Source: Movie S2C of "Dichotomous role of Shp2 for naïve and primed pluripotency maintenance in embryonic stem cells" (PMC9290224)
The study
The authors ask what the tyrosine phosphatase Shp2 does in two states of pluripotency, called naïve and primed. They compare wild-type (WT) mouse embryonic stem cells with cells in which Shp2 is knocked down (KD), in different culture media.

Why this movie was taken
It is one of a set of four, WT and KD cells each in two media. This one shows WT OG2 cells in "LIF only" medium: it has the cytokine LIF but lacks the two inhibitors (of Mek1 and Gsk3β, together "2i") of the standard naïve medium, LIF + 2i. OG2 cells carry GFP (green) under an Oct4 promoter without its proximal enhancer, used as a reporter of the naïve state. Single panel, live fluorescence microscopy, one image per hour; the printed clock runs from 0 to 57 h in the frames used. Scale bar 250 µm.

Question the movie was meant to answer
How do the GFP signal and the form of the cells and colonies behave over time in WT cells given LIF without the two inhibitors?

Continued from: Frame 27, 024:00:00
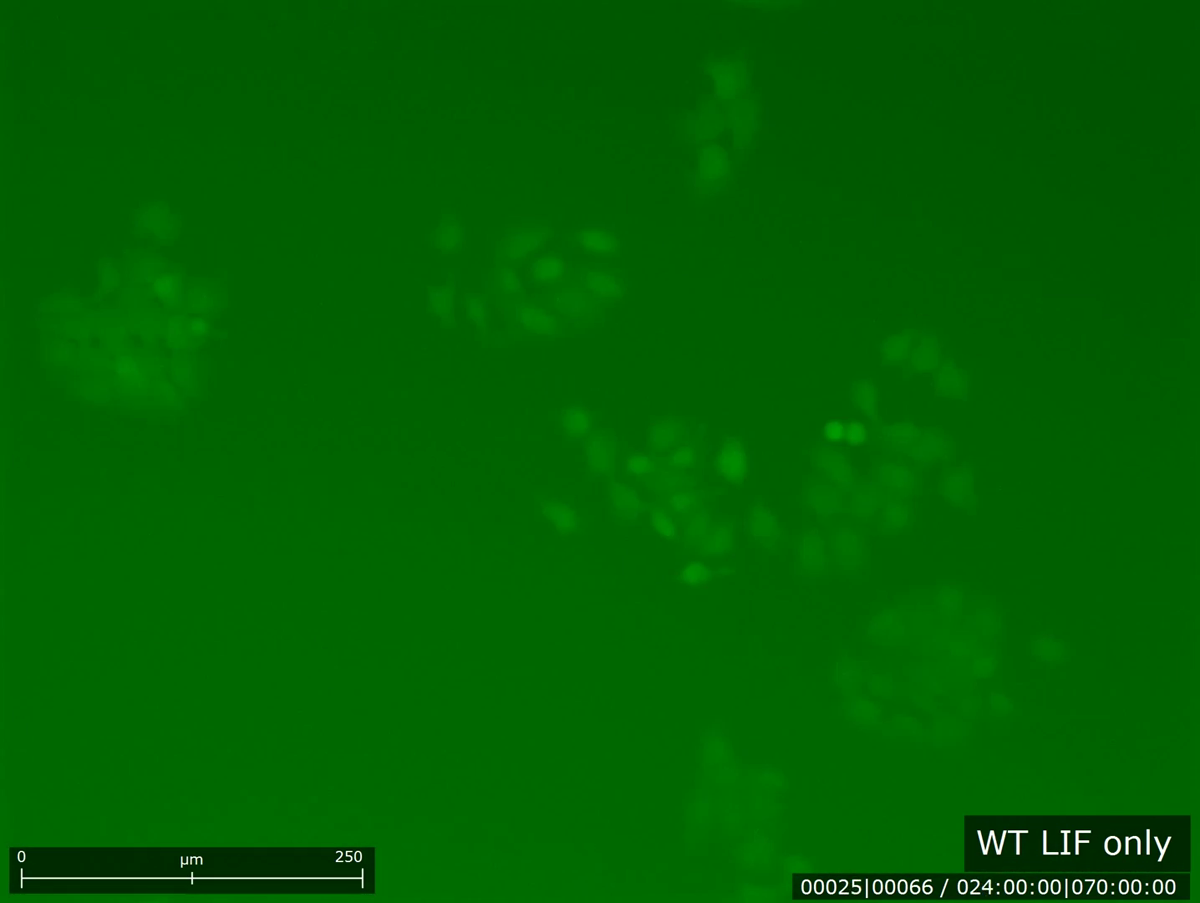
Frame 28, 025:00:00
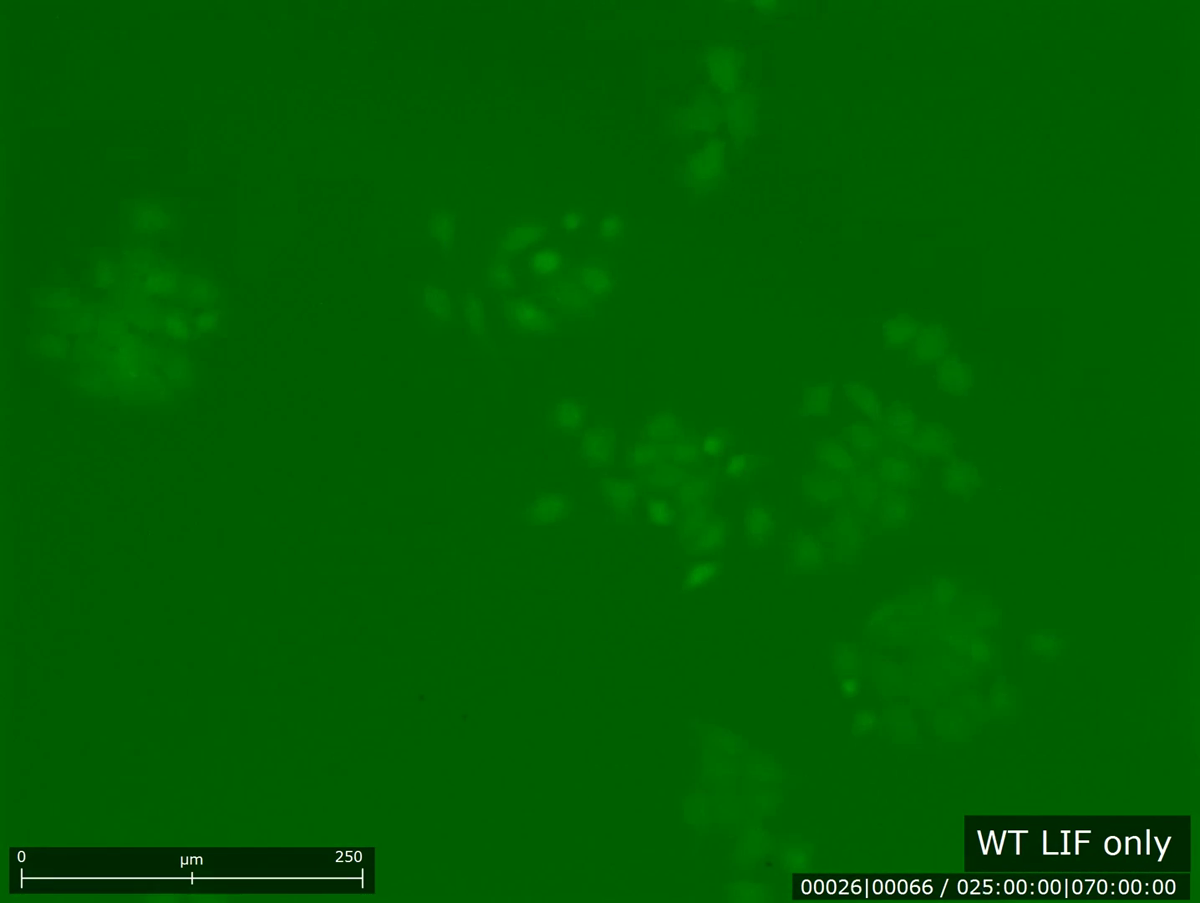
Divisions continue across the field, and daughters spread out rather than stacking. In the right-hand group, the two touching round bodies have already flattened and dimmed to match their neighbours. One is probably the angular cell now about 25 µm away at the group's upper edge, which supports mitosis followed by quick re-adhesion and movement.

Two more cells have probably divided within the hour. In the central group, one large cell gives way to two small bright bodies about 20 µm apart. In the open group between it and the left colony, an elongated cell is replaced by a similar pair about 28 µm apart, while a neighbour rounds up and may be entering mitosis. Small bright bodies at the edges of the left and lower-right colonies could be mitotic or dying.

The lower central cell loses its thin process and becomes spindle-shaped, as a motile cell would. Cells remain GFP-positive, with no sign of abrupt reporter shutdown.

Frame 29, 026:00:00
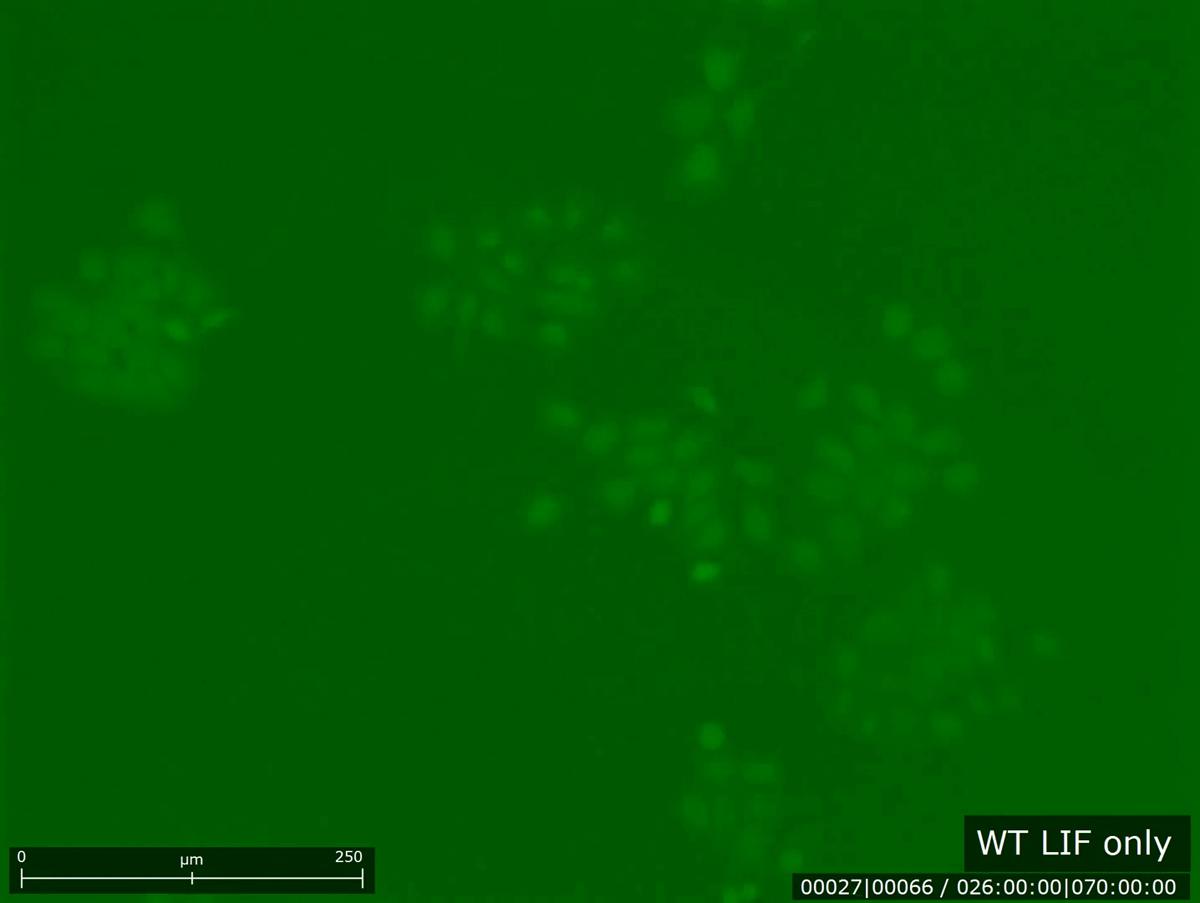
The open group between the centre and the left colony is now dividing most actively, rising from about 12 to 16 bodies in an hour. The cell that had rounded up there is gone and smaller bodies lie nearby, so it probably completed mitosis. On the group's right side, two short, parallel bodies about 16 µm apart replace a broader cell and look like fresh daughters.

In the central group, the small bright pair has separated. One has probably re-flattened close by, while the other seems to have moved about 30 µm to the group's upper edge, so these daughters disperse within an hour. The lower spindle-shaped cell shortens, and a cell at the tip of the bottom group rounds up; either may be entering mitosis.

At the left colony's edge, one bright body has stretched outward, which favours a living, spreading cell over a dying one. The lower-right colony's bright body disappears, its fate unclear. GFP persists throughout, with no abrupt shutdown.

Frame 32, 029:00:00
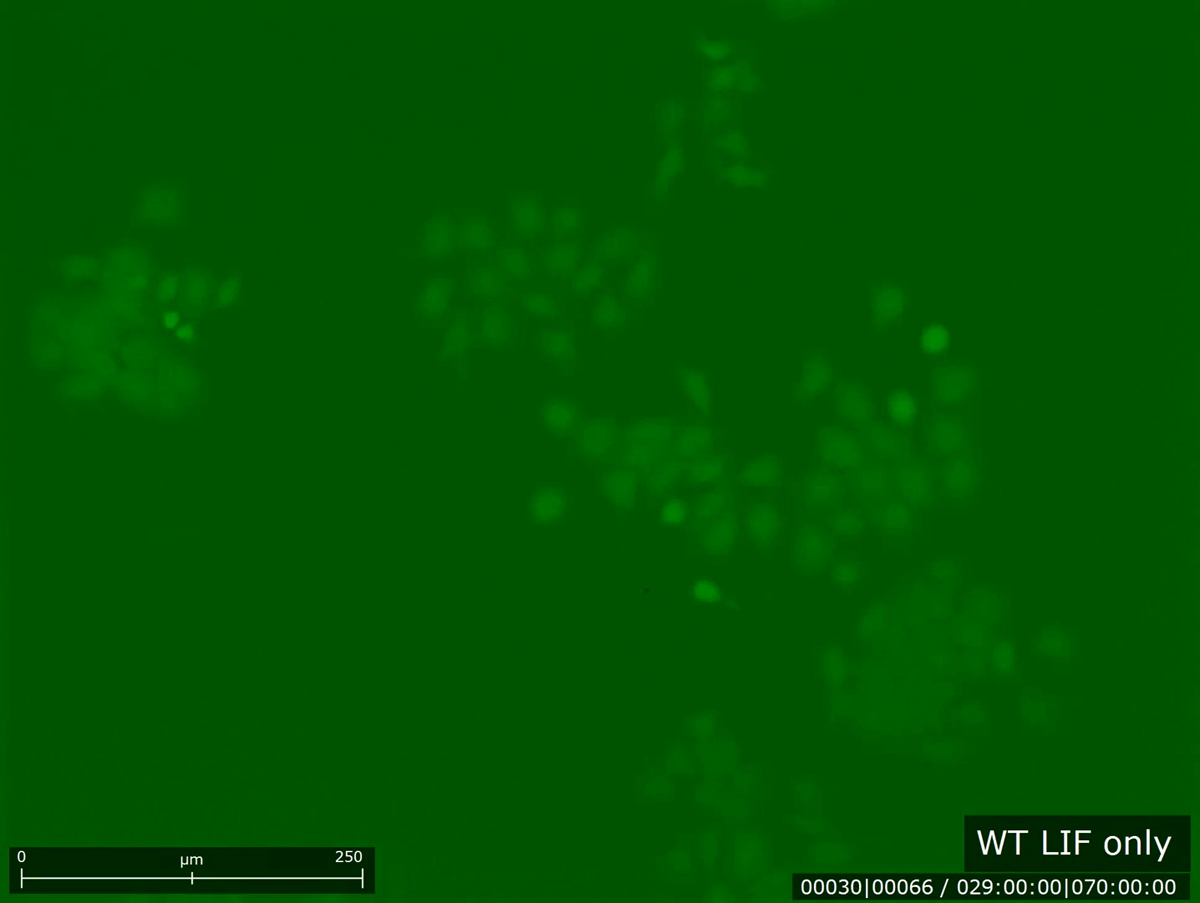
The top group gives the clearest division wave yet. Two of its four flat cells round up and brighten at 27 h and leave flat cells nearby by 28 h, just as the other two round up; by 29 h about eight flattened bodies remain. Four cells doubling in three hours, each rounded in only one hourly frame, fits successive mitoses better than death, and the angular, tapered daughters soon regain adhesion. These four had not divided since at least 12 h, and perhaps since the contraction at 7 h, so their cycle has lasted more than 15 h, longer than the central lineage's 12–13 h.

In the right-hand group, two flat cells become smooth spheres about 20 µm across at 29 h, probably entering mitosis. The left colony's bright body becomes a tiny pair about 14 µm apart, perhaps daughters, although fragmentation remains possible. The open group's newer cells broaden and pack as a flat sheet.

The lower central cell rounds up fully at 27 h but re-spreads without dividing, moves about 14 µm outward by 29 h and trails a thin process, so migration now seems likelier than the mitotic entry I suggested. GFP persists in all groups, showing no abrupt shutdown.

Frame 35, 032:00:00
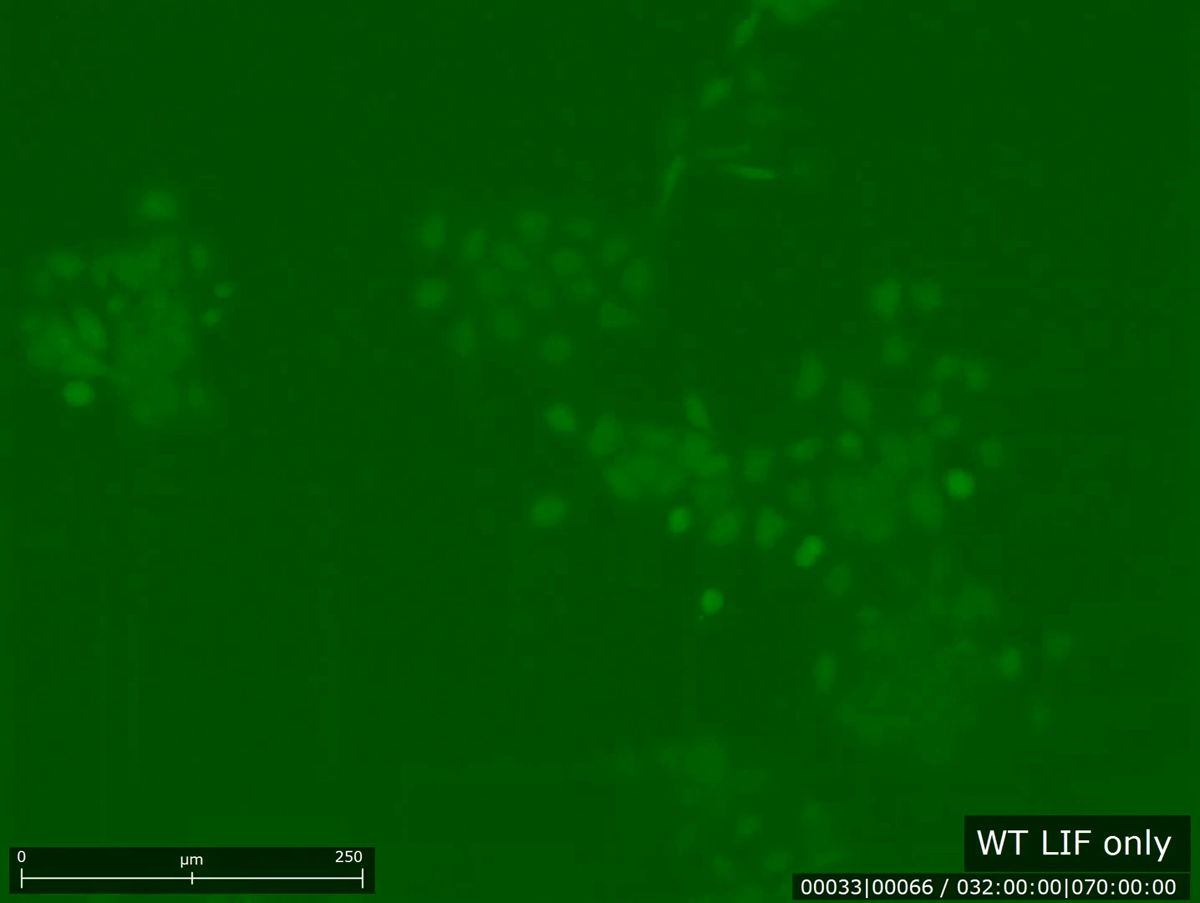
The right-hand group is now passing through a staggered division wave, as expected about 11–14 h after its members divided at 17–18 h. Both spheres seen at 29 h flatten or divide by 30 h, when a touching pair and another rounded cell appear. Two more spheres follow at 31 h and give way to smaller bodies by 32 h. Below them, a flat cell becomes a touching doublet within the last hour, probably late in cytokinesis.

The top group's recent daughters stretch into narrow spindles about 35–50 µm long, suggesting weak cell–cell cohesion and active motility; shape alone cannot show a primed state.

The left colony's tiny pair disperses by 30 h, leaving its fate uncertain, while single cells round up in turn at different places. The lower central cell stays bright and compact without dividing, its process shortening, so slow migration, poor spreading or arrest are all possible.

The lower-right colony looks dimmer only because the medium's background is falling: above background its cells keep about the same signal as at 26 h, still roughly half that of the central cells, and its total GFP grows as it expands. Its reporter is weaker than its neighbours' but is not shutting down.

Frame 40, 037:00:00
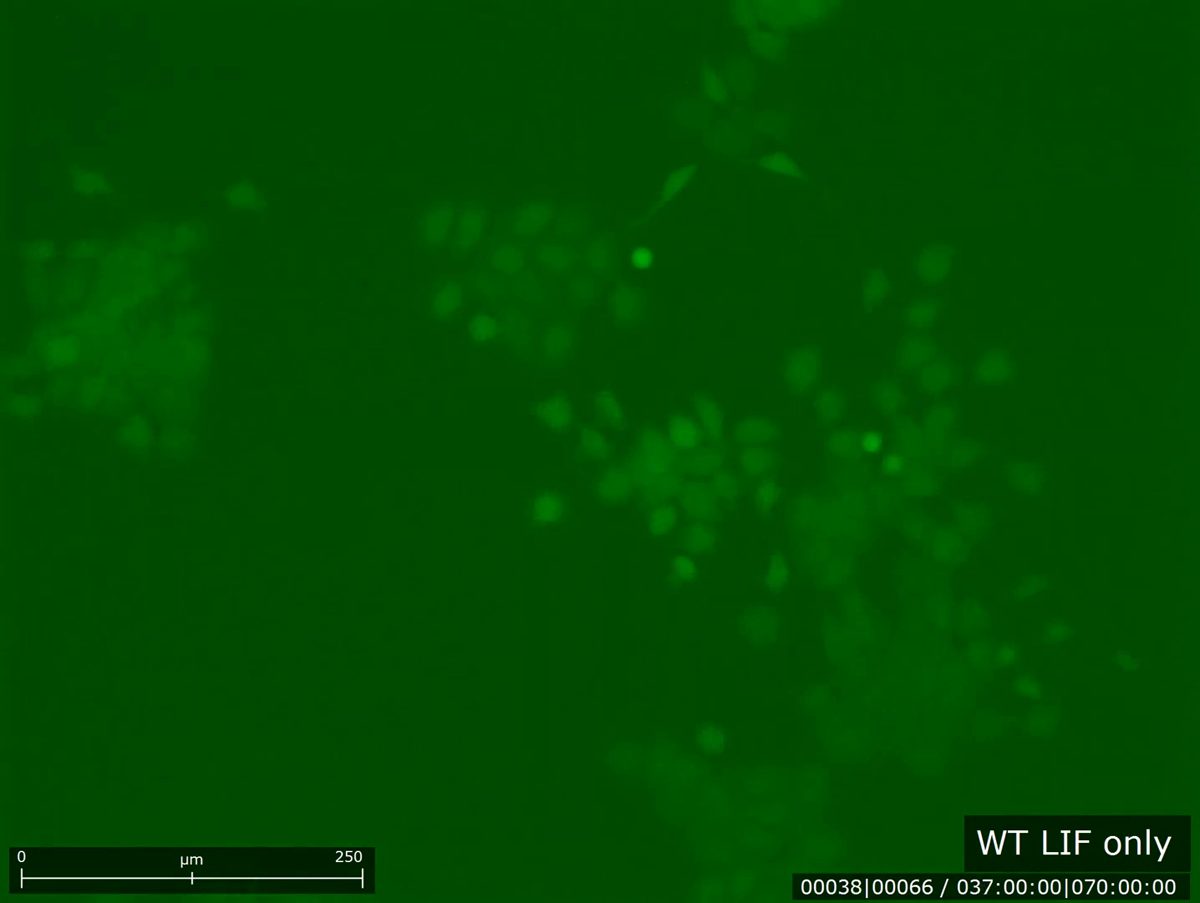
The central group is entering its third division wave, about 13–14 h after its second began, so cycling shows little sign of slowing in LIF alone. At 35 h a large cell rounds up beside two small bodies at its lower edge, and a cell at the opposite tip rounds up at 36 h, leaving two flatter cells by 37 h. The right-hand group also divides: a touching pair at 36 h separates and re-flattens, and another probable pair appears at 37 h.

Its spreading cells now meet the lower-right colony, forming a nearly continuous sheet. Above the left colony, a single outlying cell is replaced by two at 33 h, almost certainly its daughters, and they walk away from each other, from about 43 µm apart at 33 h to about 115 µm by 37 h. The lower central cell reverses, travelling about 30 µm back to its group, so it is clearly motile rather than arrested in place.

One sphere at the open group's edge stays round and bright for three hours, suggesting delayed mitosis or death. The packed sheets look dim, but above background their cells are no fainter than at 32 h, so there is no sign of reporter shutdown.

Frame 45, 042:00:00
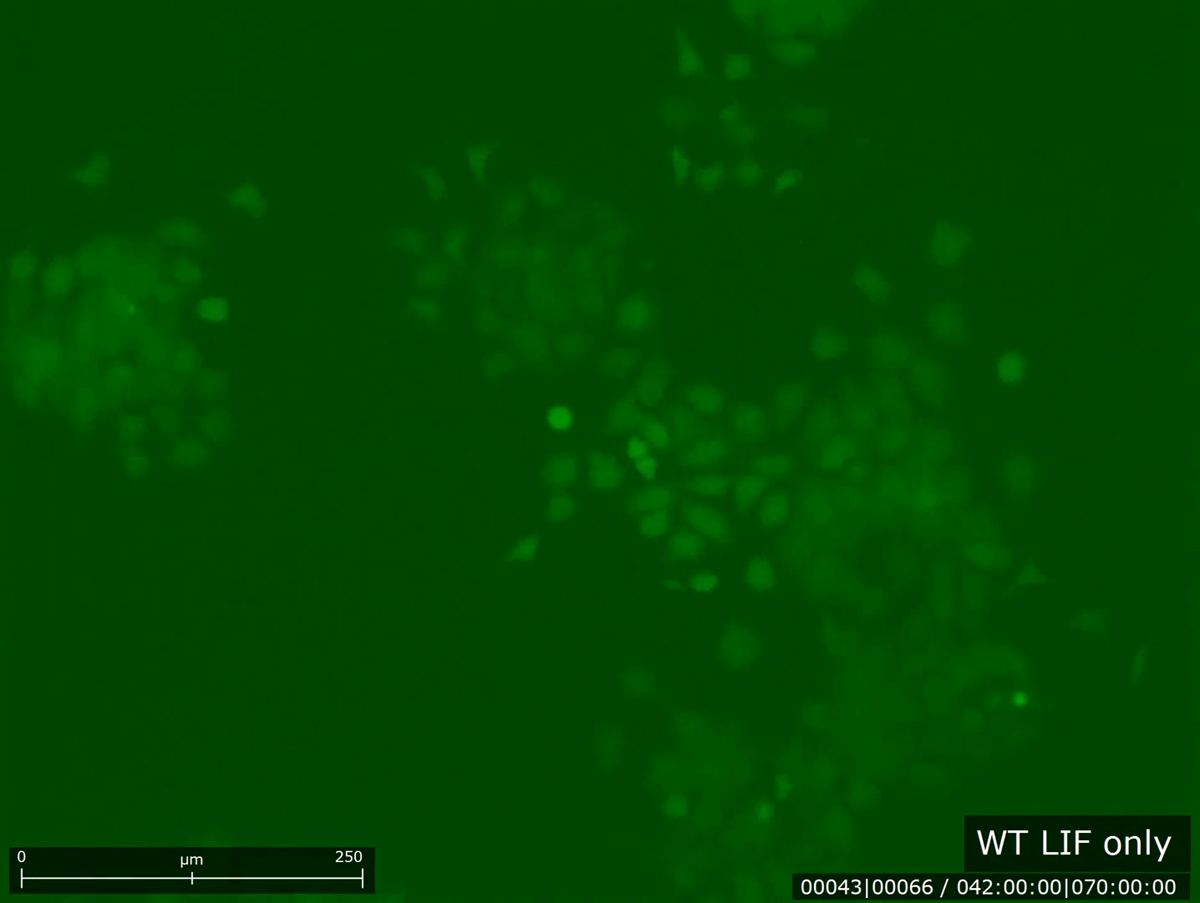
The cells keep dividing and moving, and their flat groups are merging into one sheet. The top group's two motile spindles round up by 41 h, one already a touching pair, and by 42 h four small bodies lie there, about 13 h after that group's last wave, so elongation did not take these cells out of cycle. Before rounding, each spindle's total GFP had risen by more than half since 31 h, so these migrants are still making reporter. Other daughters fill the gaps: a pair on the right-hand group's inner edge at 38 h separates within an hour, and another at 41 h flattens between the open and central groups. The central group now abuts the right-hand sheet, its cells angular and elongated, with a fresh pair inside and a sphere probably entering mitosis beside it.

The open group's sphere stays round until 41 h, then collapses within an hour to a small, faint remnant with no daughters, so it most probably died. What is probably the motile lower central cell leaves again, trailing a long process, and returns.

The left colony broadens by division at its edges. The packed sheets look dim against the central cells, but above background they have not faded since 37 h; a lower reporter level there, rather than a decline, fits best.

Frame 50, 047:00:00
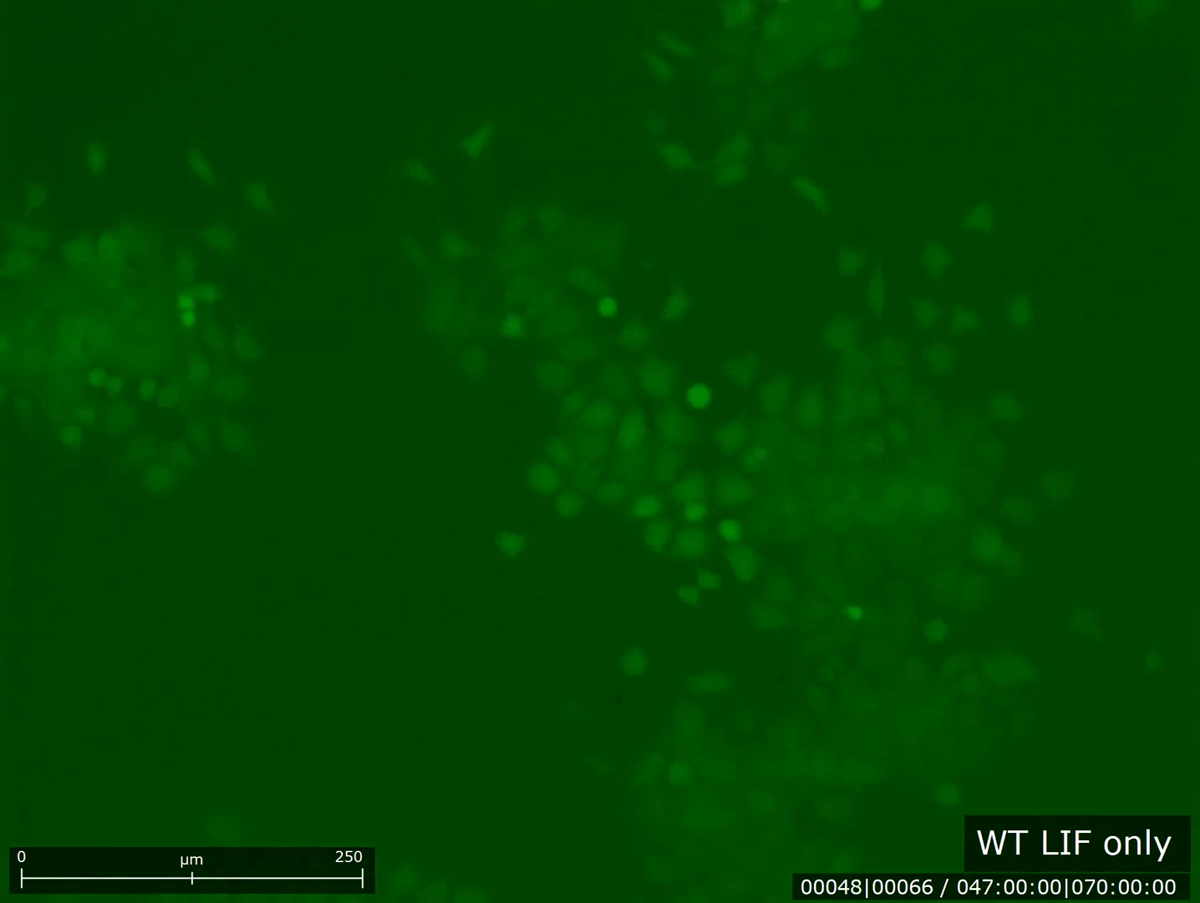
The central lineage now divides asynchronously, as cycle-length differences accumulate over generations. One cell is round at 45 h, a tight pair at 46 h and flat by 47 h. Another, at the lower margin, rounds by 44 h, indents at 46 h and is two bodies at 47 h, a slower mitosis. The right-hand group's round cells and pairs also re-flatten, without domes forming.

Migration does not take cells out of cycle. Of the two sisters that separated above the left colony at 33 h, one rounds at 44 h and is two by 45 h, its elongated daughters nearly 50 µm apart by 47 h; the other is two by 46 h. Both therefore cycled in about 12–13 h while apart from any colony. Above the top group, a sphere at 45 h is replaced by two parallel spindles, probably daughters.

Growth and spreading close the gap between the open and central groups. The lower-right colony's tiny, intense body persists unspread until 46 h, favouring death or debris. GFP remains in every group. Cells in the packed sheets carry about half to two-thirds of the central cells' signal, but both levels have held roughly steady since 42 h, which argues for stable heterogeneity rather than decline.

